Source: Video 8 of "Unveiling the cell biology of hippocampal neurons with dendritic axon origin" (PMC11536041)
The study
In cultured rat hippocampal neurons, the authors compare cells whose axon arises from a dendrite (axon-carrying-dendrite, AcD, neurons) with cells whose axon arises from the soma (nonAcD), looking at development, cytoskeleton, cargo transport and the axon initial segment (AIS).

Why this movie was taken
It follows one cargo in both cell types. Neurons were transfected at DIV10 with NPY-EGFP (dense core vesicles) and imaged live 12-16 h later by TIRF/oblique illumination. Contrast appears inverted: dark is NPY-EGFP signal. The AIS was identified by a neurofascin antibody, not shown here; some AISs were photobleached before recording. Two cells, panels A and B. Black arrowheads: AIS. Pink arrowhead (only in A): stem dendrite, the shared root of axon and AcD. The caption calls A nonAcD and B AcD, but the pink arrowhead suggests the reverse, so cell identity is uncertain. Printed clocks, apparently min:s, run 00:00-00:40 in A and 00:00-01:00 in B. Playback 30 frames/s; scale bars 10 µm.

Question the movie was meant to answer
How do NPY-EGFP vesicles behave at the AIS, and does this differ between the two cell types?

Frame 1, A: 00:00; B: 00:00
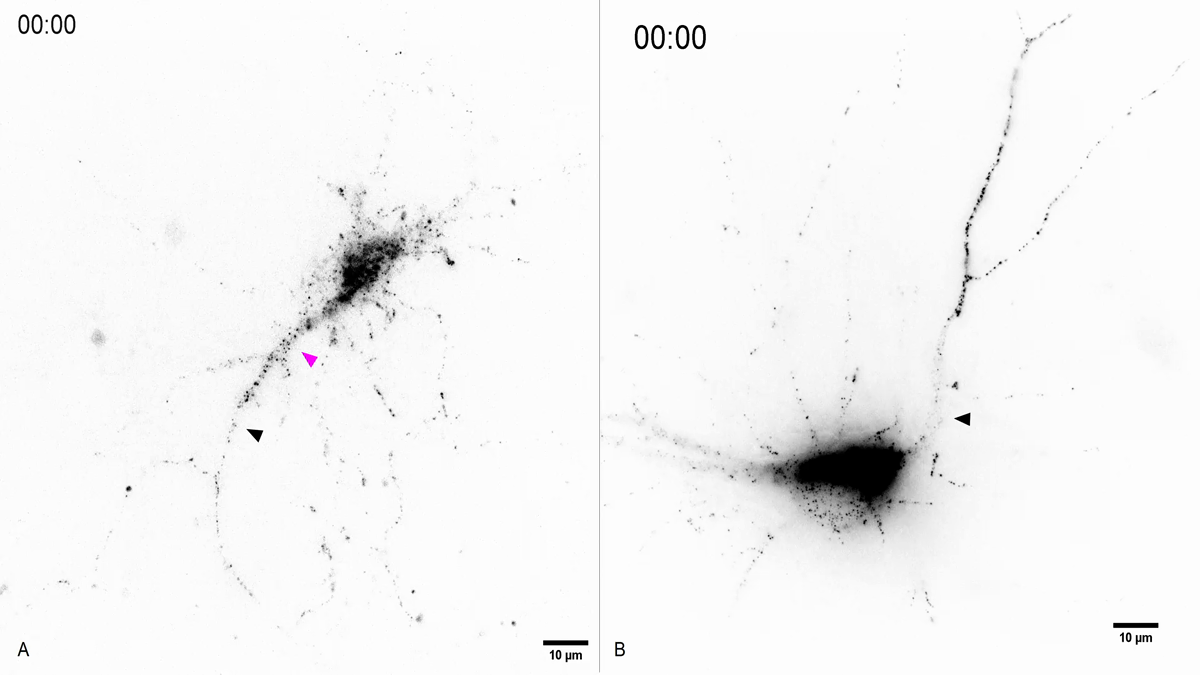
Both neurons are producing dense core vesicles in the soma and sending them into dendrites and axon, and the question is how that cargo passes the axon initial segment (AIS). From other work, neuropeptides such as NPY are packaged at the trans-Golgi, and the vesicles ride microtubules, driven outward in axons mainly by the kinesin-3 KIF1A and back toward the soma by dynein. The AIS, built on ankyrin-G with dense actin and bundled microtubules, keeps many dendritic cargoes out while admitting axonal ones. Vesicles from the soma meet it directly in a nonAcD cell, but must first cross a stem dendrite in an AcD cell.

Here NPY-EGFP fills both somata, probably Golgi plus crowded vesicles, and puncta already occupy many neurites, so the cargo is not restricted to axons. In A, vesicles line the stem dendrite and become sparser past the AIS arrowhead. In B, the axon appears to leave the soma directly, fitting a nonAcD cell and the arrowheads rather than the caption. Its AIS holds only faint puncta, while the axon beyond is densely loaded. That gap could mean rapid passage or limited entry, but prior bleaching or a process lying above the illuminated layer could also produce it. One frame cannot show which vesicles are moving.

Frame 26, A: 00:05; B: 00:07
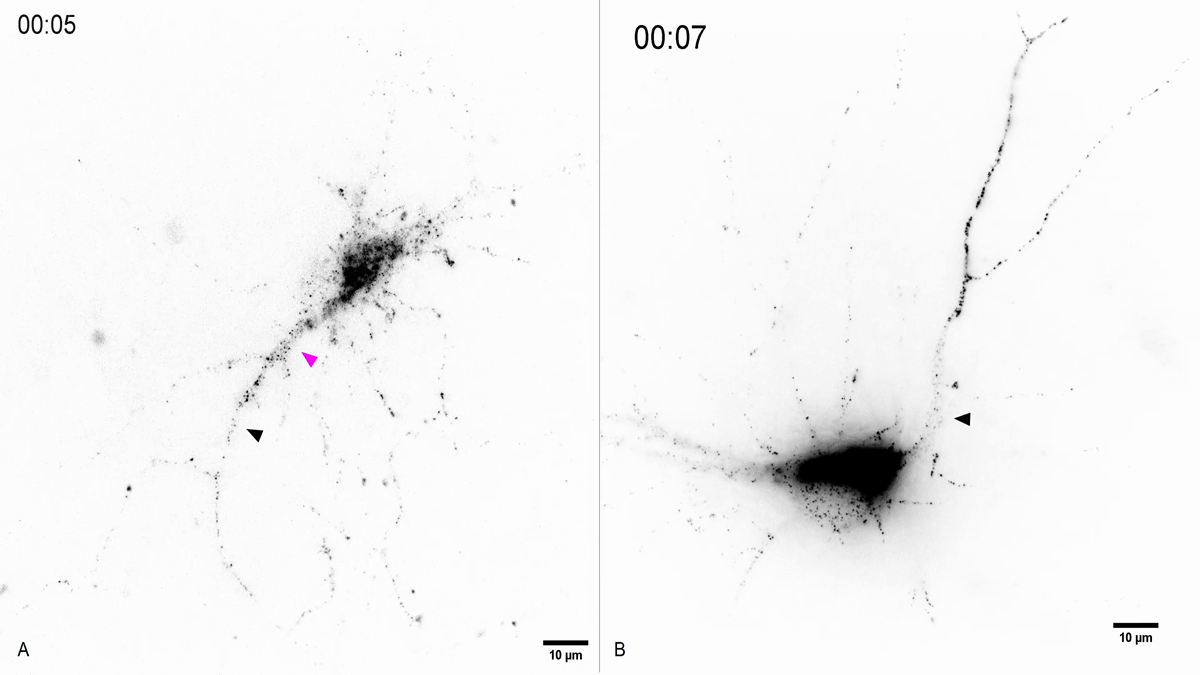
Both neurons now show a mixture of mobile and parked dense core vesicles, and single ones can be followed. In A, one bright vesicle runs outward through the stem dendrite and its branching region, covering about 10 µm in 4 s, while a cluster just before the AIS holds its place. A faint vesicle runs the other way, at nearly 2 µm/s, through the AIS toward its arrowhead, so this AIS admits returning cargo too. In B, the loaded axon beyond the AIS keeps much of its pattern for 7 s, but the faint AIS is busy: one vesicle moves about 4 µm outward from the soma end, and another moves about 4 µm back toward the soma before halting midway.

In cortical axons in vivo, NPY vesicles average about 1.5 µm/s outward and 1.1 µm/s back (PMC9718525), so A's runs are brisk. Outward runs probably reflect kinesin-3 and inward ones dynein on plus-end-out microtubules, though neither motors nor microtubules are labelled. Vesicles that hold still may have inactive, opposed or detached motors, or be tethered to actin or membrane.

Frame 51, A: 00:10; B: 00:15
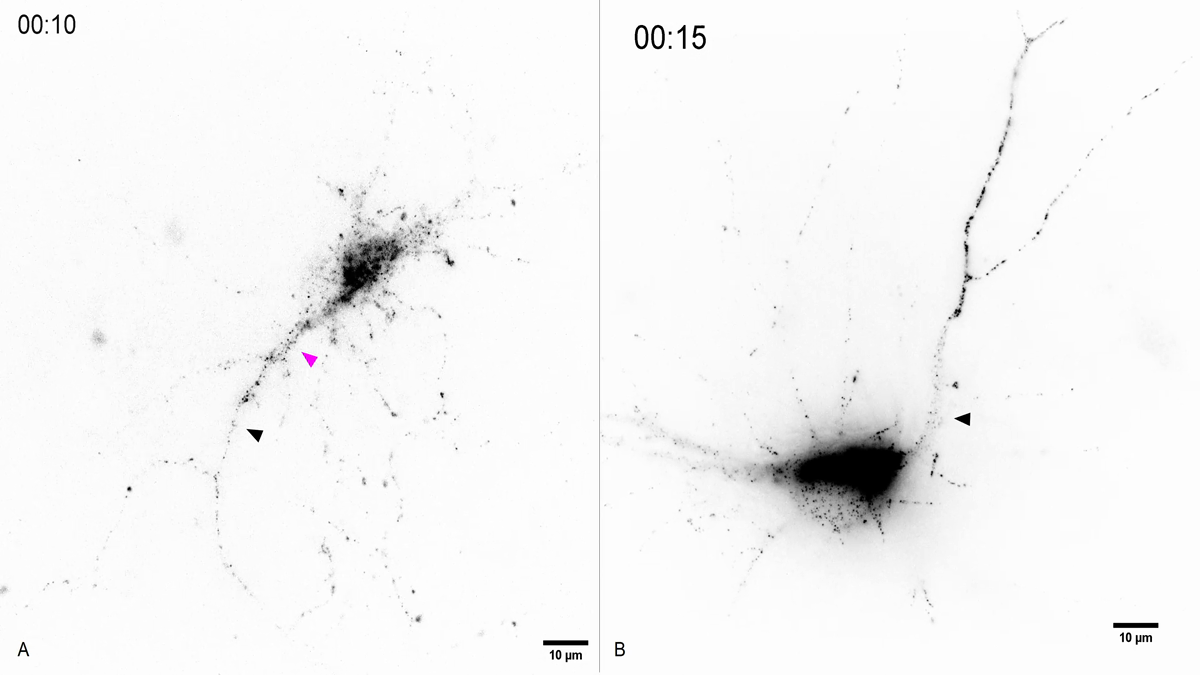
In A, the bright vesicle that came through the stem dendrite slows to about 1.3 µm/s and reaches the parked cluster just before the AIS at about 9 s, where it merges with it. The core of the cluster stays put while the axon root on its soma side becomes sparser, so mobile vesicles are joining and passing through a parked population. The AIS gains no lasting load, but it is not idle: a faint vesicle returning toward the soma reaches the arrowhead at about 6 s, and another faint one runs outward beyond it. Passage in this cell is therefore by single vesicles rather than by a bulk surge.

In B, the outward-moving vesicle stops about 10 µm from the soma, a second sets out along the same route at about 10 s, and the one that came back from farther out stays halted. The axon beyond the AIS keeps much of its dense pattern. Elsewhere, cargo artificially coupled to myosin V stalls on actin patches in the proximal axon (PMC5581344), and lysosomes stall at dendritic actin patches (PMC6669925); similar anchoring could hold A's core group and B's halted vesicles, but actin is unlabelled here.

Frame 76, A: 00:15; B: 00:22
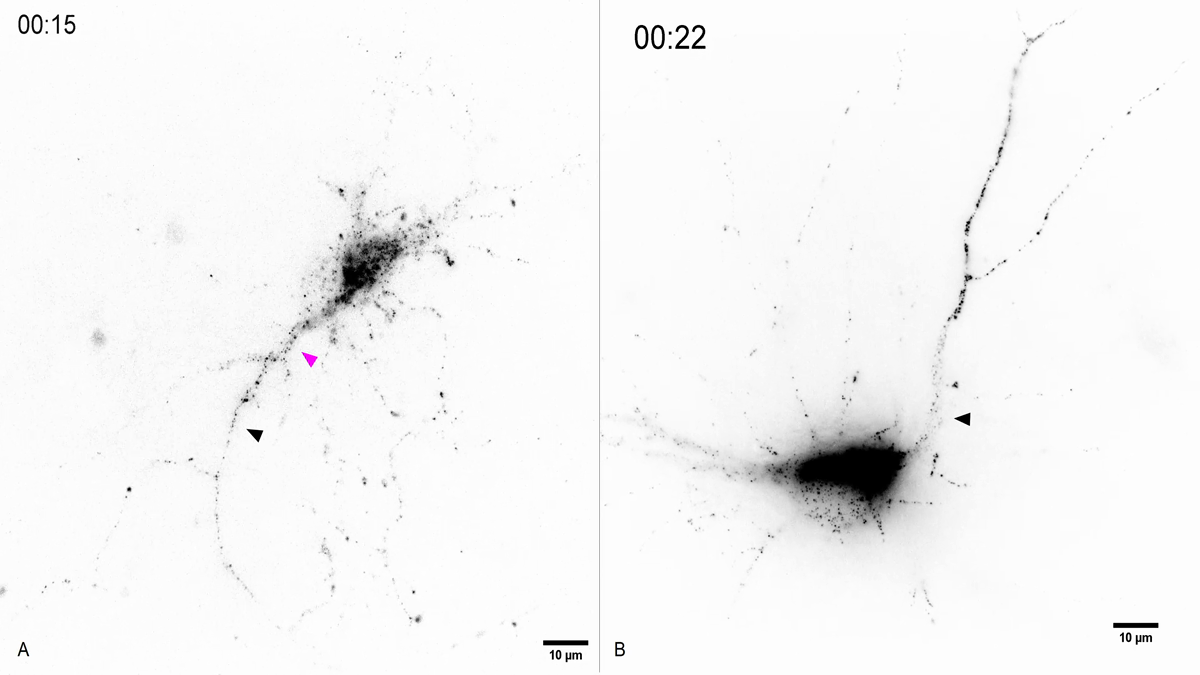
In A, one dense core vesicle leaves the parked group at about 12.5 s and enters the AIS, moving nearly 3 µm outward by 15 s. It is probably the one that arrived through the stem dendrite at about 9 s, held for roughly 3 s at the group, although crowding there hides its identity. Its continuous outward path shows that the AIS admits cargo from the stem dendrite, and its speed of about 1 µm/s suits a kinesin-driven vesicle. It is slower than in the stem dendrite, so something at the AIS entrance may oppose it, perhaps actin contact or dynein. The compact core of the group remains after it goes, so a parked fraction and a travelling one share this site.

In B, the AIS carries traffic in both directions. The vesicle halted midway starts again at about 15 s and moves some 4 µm farther toward the soma, while the second vesicle from the soma pauses for about 2 s and then moves 4 µm outward. Their stop-and-go runs show that B's faint AIS is not empty or closed. The axon beyond keeps only part of its exact pattern over 7 s, so held and moving cargo are mixed there as well.

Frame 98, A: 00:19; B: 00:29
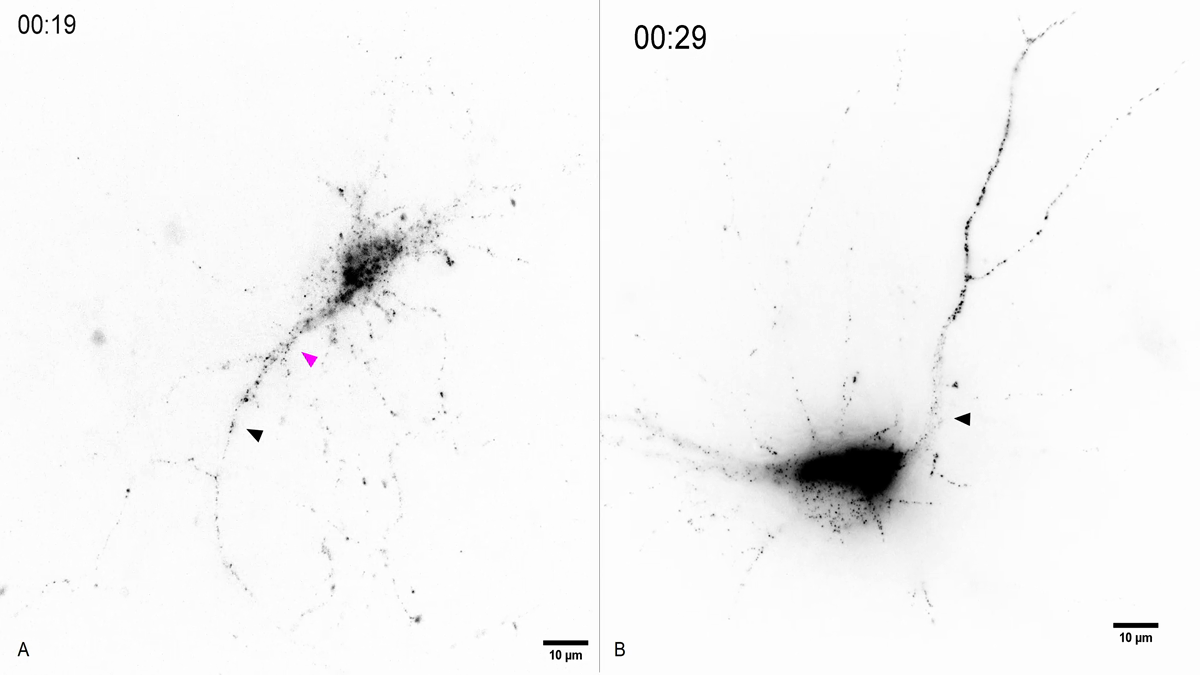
In A, the dense core vesicle that entered the AIS pauses and then runs on. It nearly stops from about 16 to 17 s, some 2 µm short of the arrowhead, then accelerates to about 1.5 µm/s and passes the arrowhead at about 18 s. The strong spot there is this vesicle passing in front of fainter, nearly stationary ones, and it weakens at that place because the vesicle moves outward. A stall of a second followed by a full-speed run fits brief actin contact or motors in opposition before kinesin wins, neither of which is visible here. The compact group just before the AIS keeps its core, so parked and mobile vesicles still share this stretch.

In B, the AIS is fed from both ends. A vesicle held at its distal edge leaves the loaded axon at about 23 s and moves nearly 4 µm into the AIS, toward the soma, while the second vesicle from the soma advances another 5 µm outward. In the axon beyond, one vesicle travels about 6 µm toward the soma in 7 s, so part of that store is in transit rather than held.

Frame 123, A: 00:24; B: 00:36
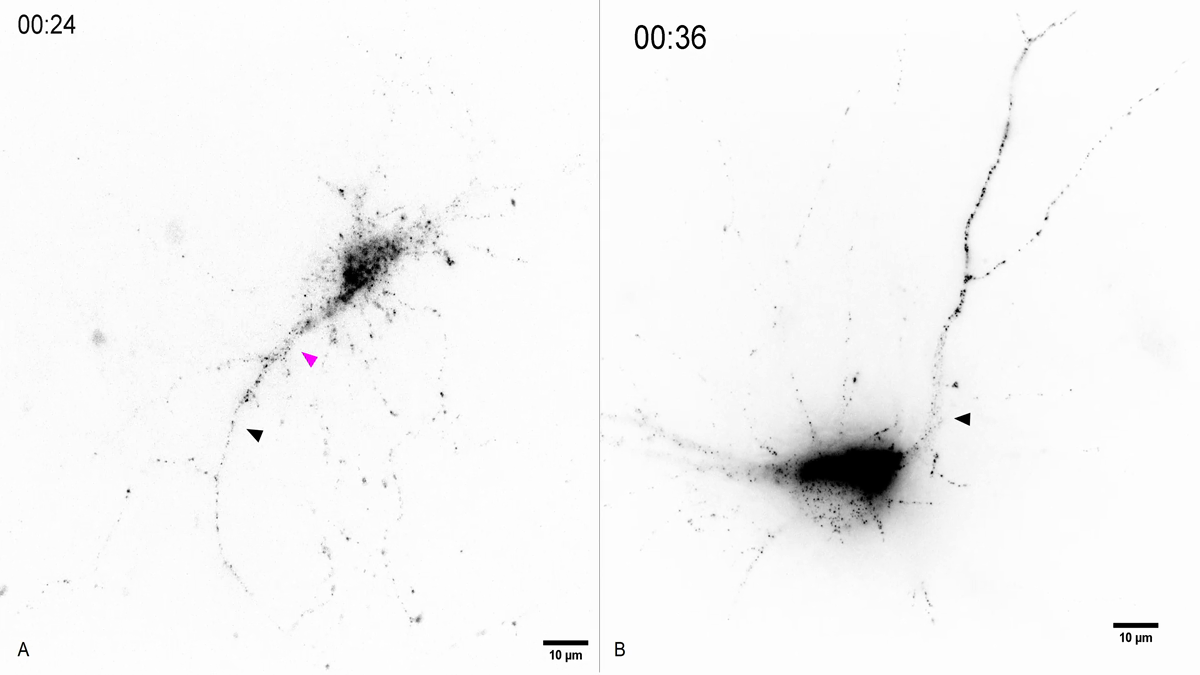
In A, the travelling dense core vesicle carries on outward and leaves the stretch beside the AIS arrowhead. It covers about 7 µm between 19 and 24 s, at roughly 1.5 µm/s, so the local thinning is export toward the axon rather than return or fading. Fainter puncta stay near the arrowhead almost without moving, so the AIS holds a few parked vesicles alongside those that cross. The compact group just before the AIS is also still distinct. Upstream, another bright vesicle works slowly through the branching region of the stem dendrite, which suggests that cargo arrives one vesicle at a time.

In B, the two vesicles approaching each other along the AIS both stop, one about 18 µm from the soma and the other a few micrometres inside the distal edge. A second vesicle then crosses that edge from the loaded axon and moves some 2-3 µm into the AIS. It looks as strong inside as outside, so depth alone is unlikely to make the distal AIS faint; few or previously bleached vesicles would explain it better.

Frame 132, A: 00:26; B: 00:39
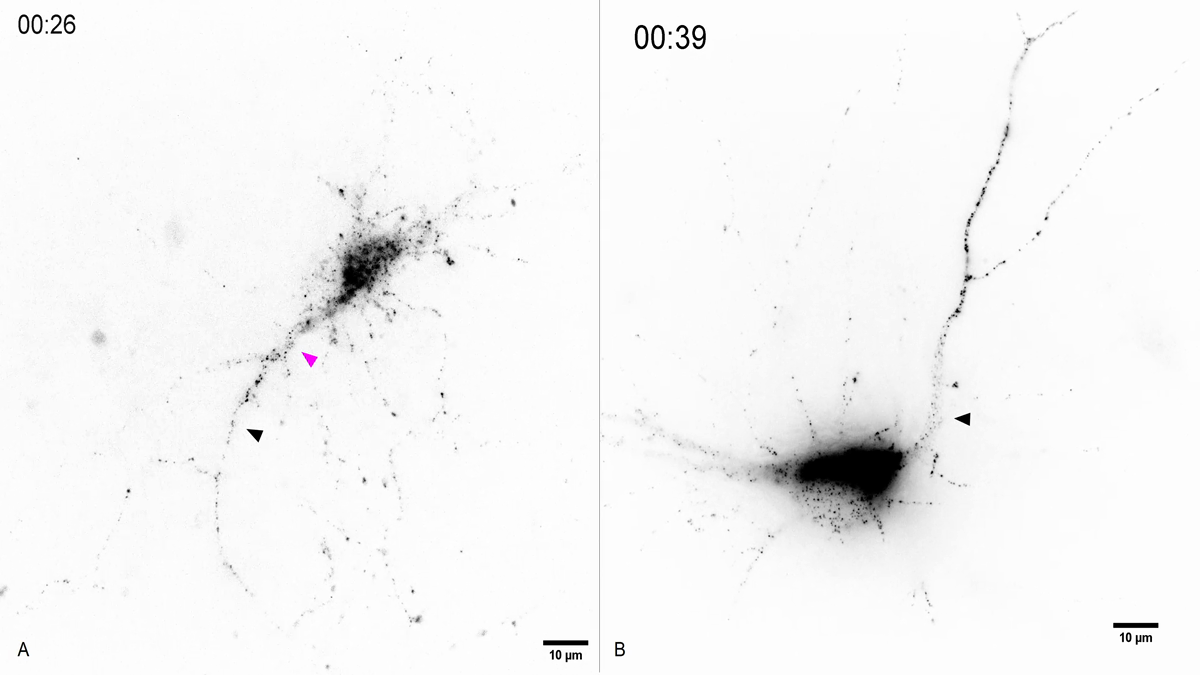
In A, a dense core vesicle from the branching region of the stem dendrite now runs into the axon root, about 4 µm in 2 s. Its arrival strengthens the broken chain of puncta leading to the parked group, so the restocking seen here owes much to one fast vesicle, probably kinesin-driven, rather than a batch. It stops about 6 µm short of the parked group by 26 s. This stop lies well upstream of the AIS arrowhead, so pausing is not confined to the AIS entrance.

Meanwhile the vesicle that passed the arrowhead earlier moves another 3 µm outward and comes close to the first branch of the axon. The AIS beside its arrowhead again holds only small, faint puncta, as expected when cargo crosses singly.

In B, the vesicle that most recently entered the AIS from the axon pauses near the distal edge and then moves inward again by about 1 µm. The axonal store beyond keeps much of its pattern over these 3 s.

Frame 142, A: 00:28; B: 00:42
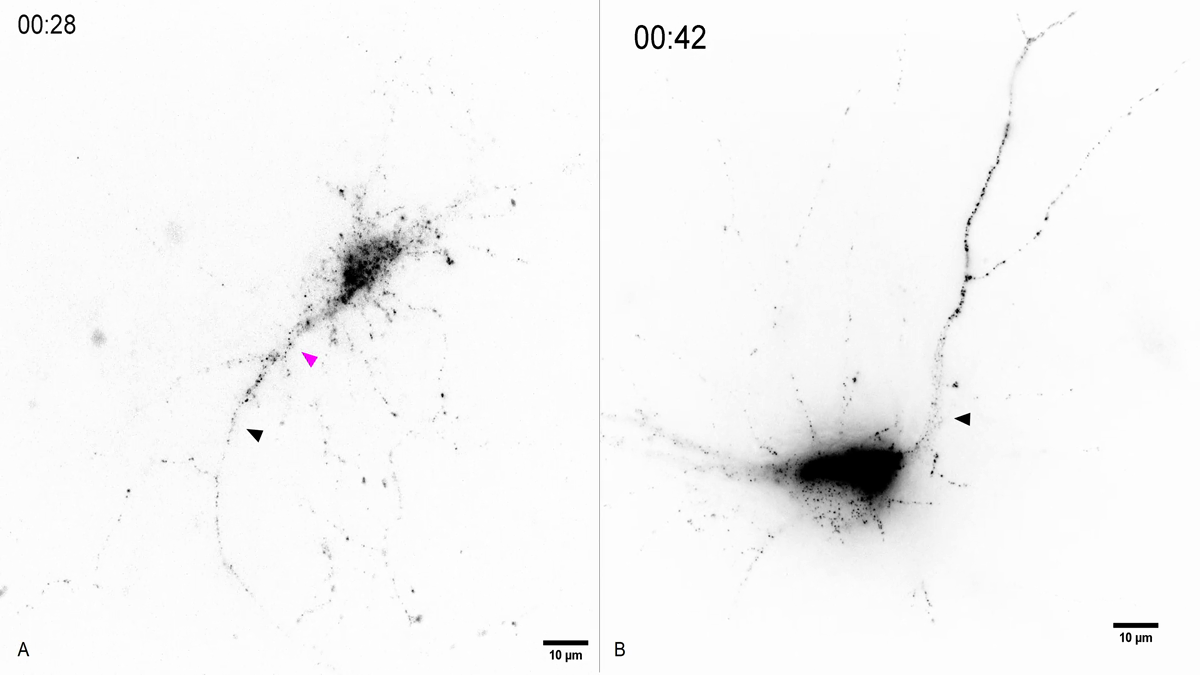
In A, the leading dense core vesicle completes its crossing and passes the first branch point of the axon at about 27 s. It takes the main axon without stopping and speeds up to about 2.5 µm/s. From the parked group to this branch it has travelled some 17 µm in about 14 s, so the AIS lets cargo from the stem dendrite through to the axon beyond. The faster run past the branch suggests that the proximal axon slows kinesin more than the shaft beyond does, though one vesicle cannot establish that.

The follower in the axon root stays almost still, about 6 µm short of the parked group. The root keeps its row of puncta and the AIS arrowhead region stays faint, because nothing bright happens to be crossing there at this moment.

In B, the vesicle that came in from the axon moves about 1 µm farther toward the soma and stops by 40 s, next to the earlier entrant. Two returning vesicles halting at nearly the same place hints at a shared holding site in the distal AIS.

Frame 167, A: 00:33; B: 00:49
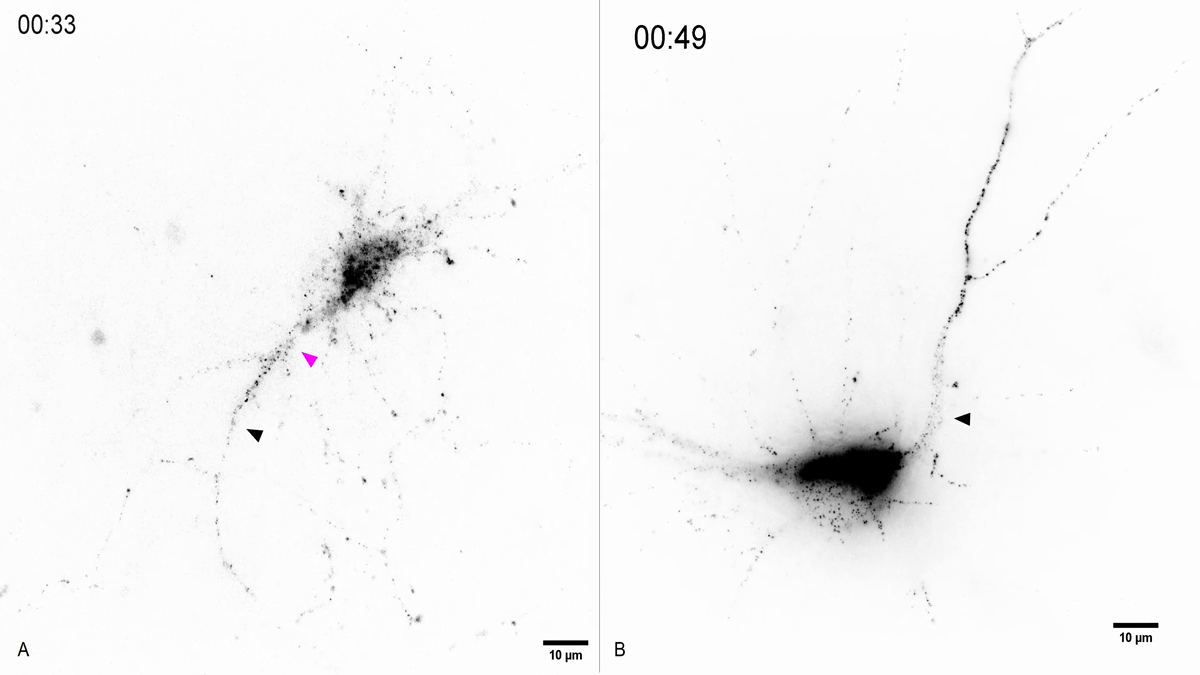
In A, a second dense core vesicle enters the AIS. The follower held in the axon root sets off at about 29-30 s, runs at nearly 2 µm/s through the parked group without stopping, and is in the first part of the AIS by 33 s. The parked group therefore does not oblige every vesicle to wait: the earlier one seemed to halt there, while this one passes straight by. Pausing probably depends on each vesicle's motors and contacts rather than on a fixed gate. Behind it, a third vesicle moves through the branching region into the axon root, and the string of separate puncta there partly reflects this succession. The first vesicle continues outward along the main axon.

In B, a vesicle starts outward again in the part of the AIS nearer the soma and advances about 5 µm, while faint vesicles run back toward the soma from the distal half. In the axon beyond, one vesicle gains another 5 µm toward the soma, so that store is partly on the move, although a strong signal stays fixed at its first branch point.

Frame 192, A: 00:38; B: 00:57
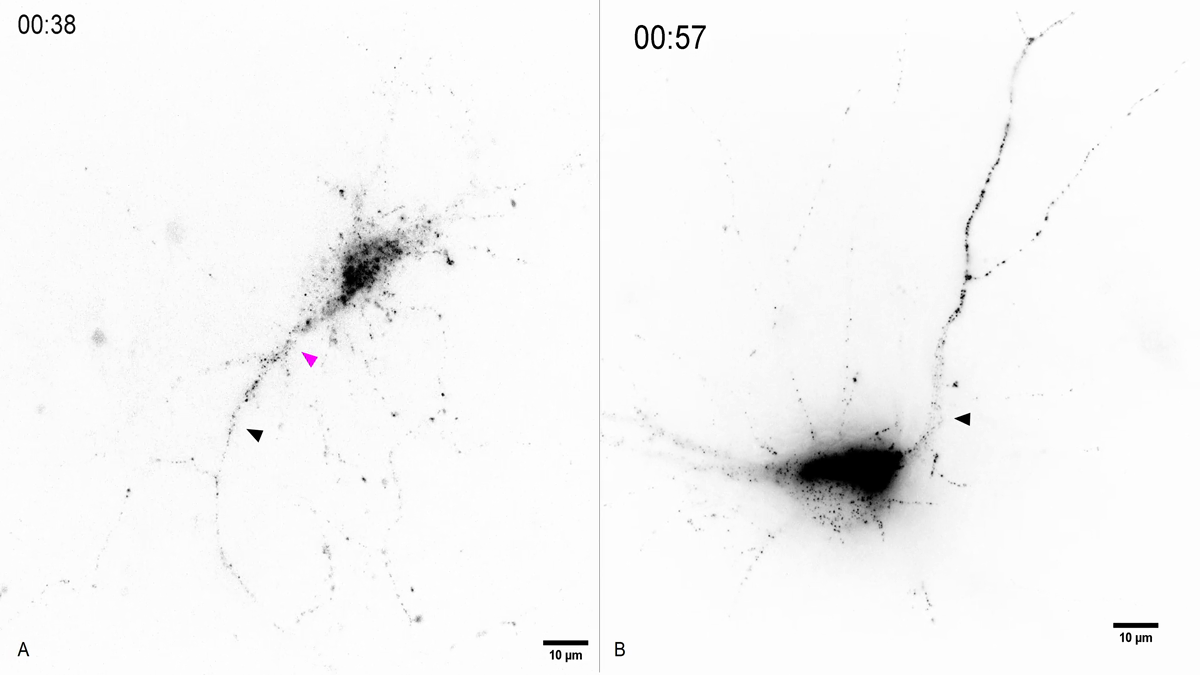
In A, the second dense core vesicle travels along the AIS and passes the arrowhead at about 37 s. It slows to roughly 1 µm/s in the first part of the AIS, much as the earlier one did, then speeds up to about 1.6 µm/s. Both vesicles were therefore slower on entering the AIS than farther along, which fits extra resistance at its start from actin contact or opposing dynein, though neither is shown. A third vesicle follows through the axon root, advancing about 5 µm, so the row of puncta there changes as cargo moves down it. The parked group keeps its core throughout, so most exchange bypasses it.

In B, a vesicle runs about 5 µm outward along the AIS between 49 and 54 s and then pauses beyond the arrowhead. Over nearly a minute much of the axonal pattern beyond the AIS has changed, apart from its most fixed sites, so the store is a mixture of held and moving cargo. B's runs are slower and interrupted by longer stops than A's, but one cell of each kind cannot assign that to axon origin.

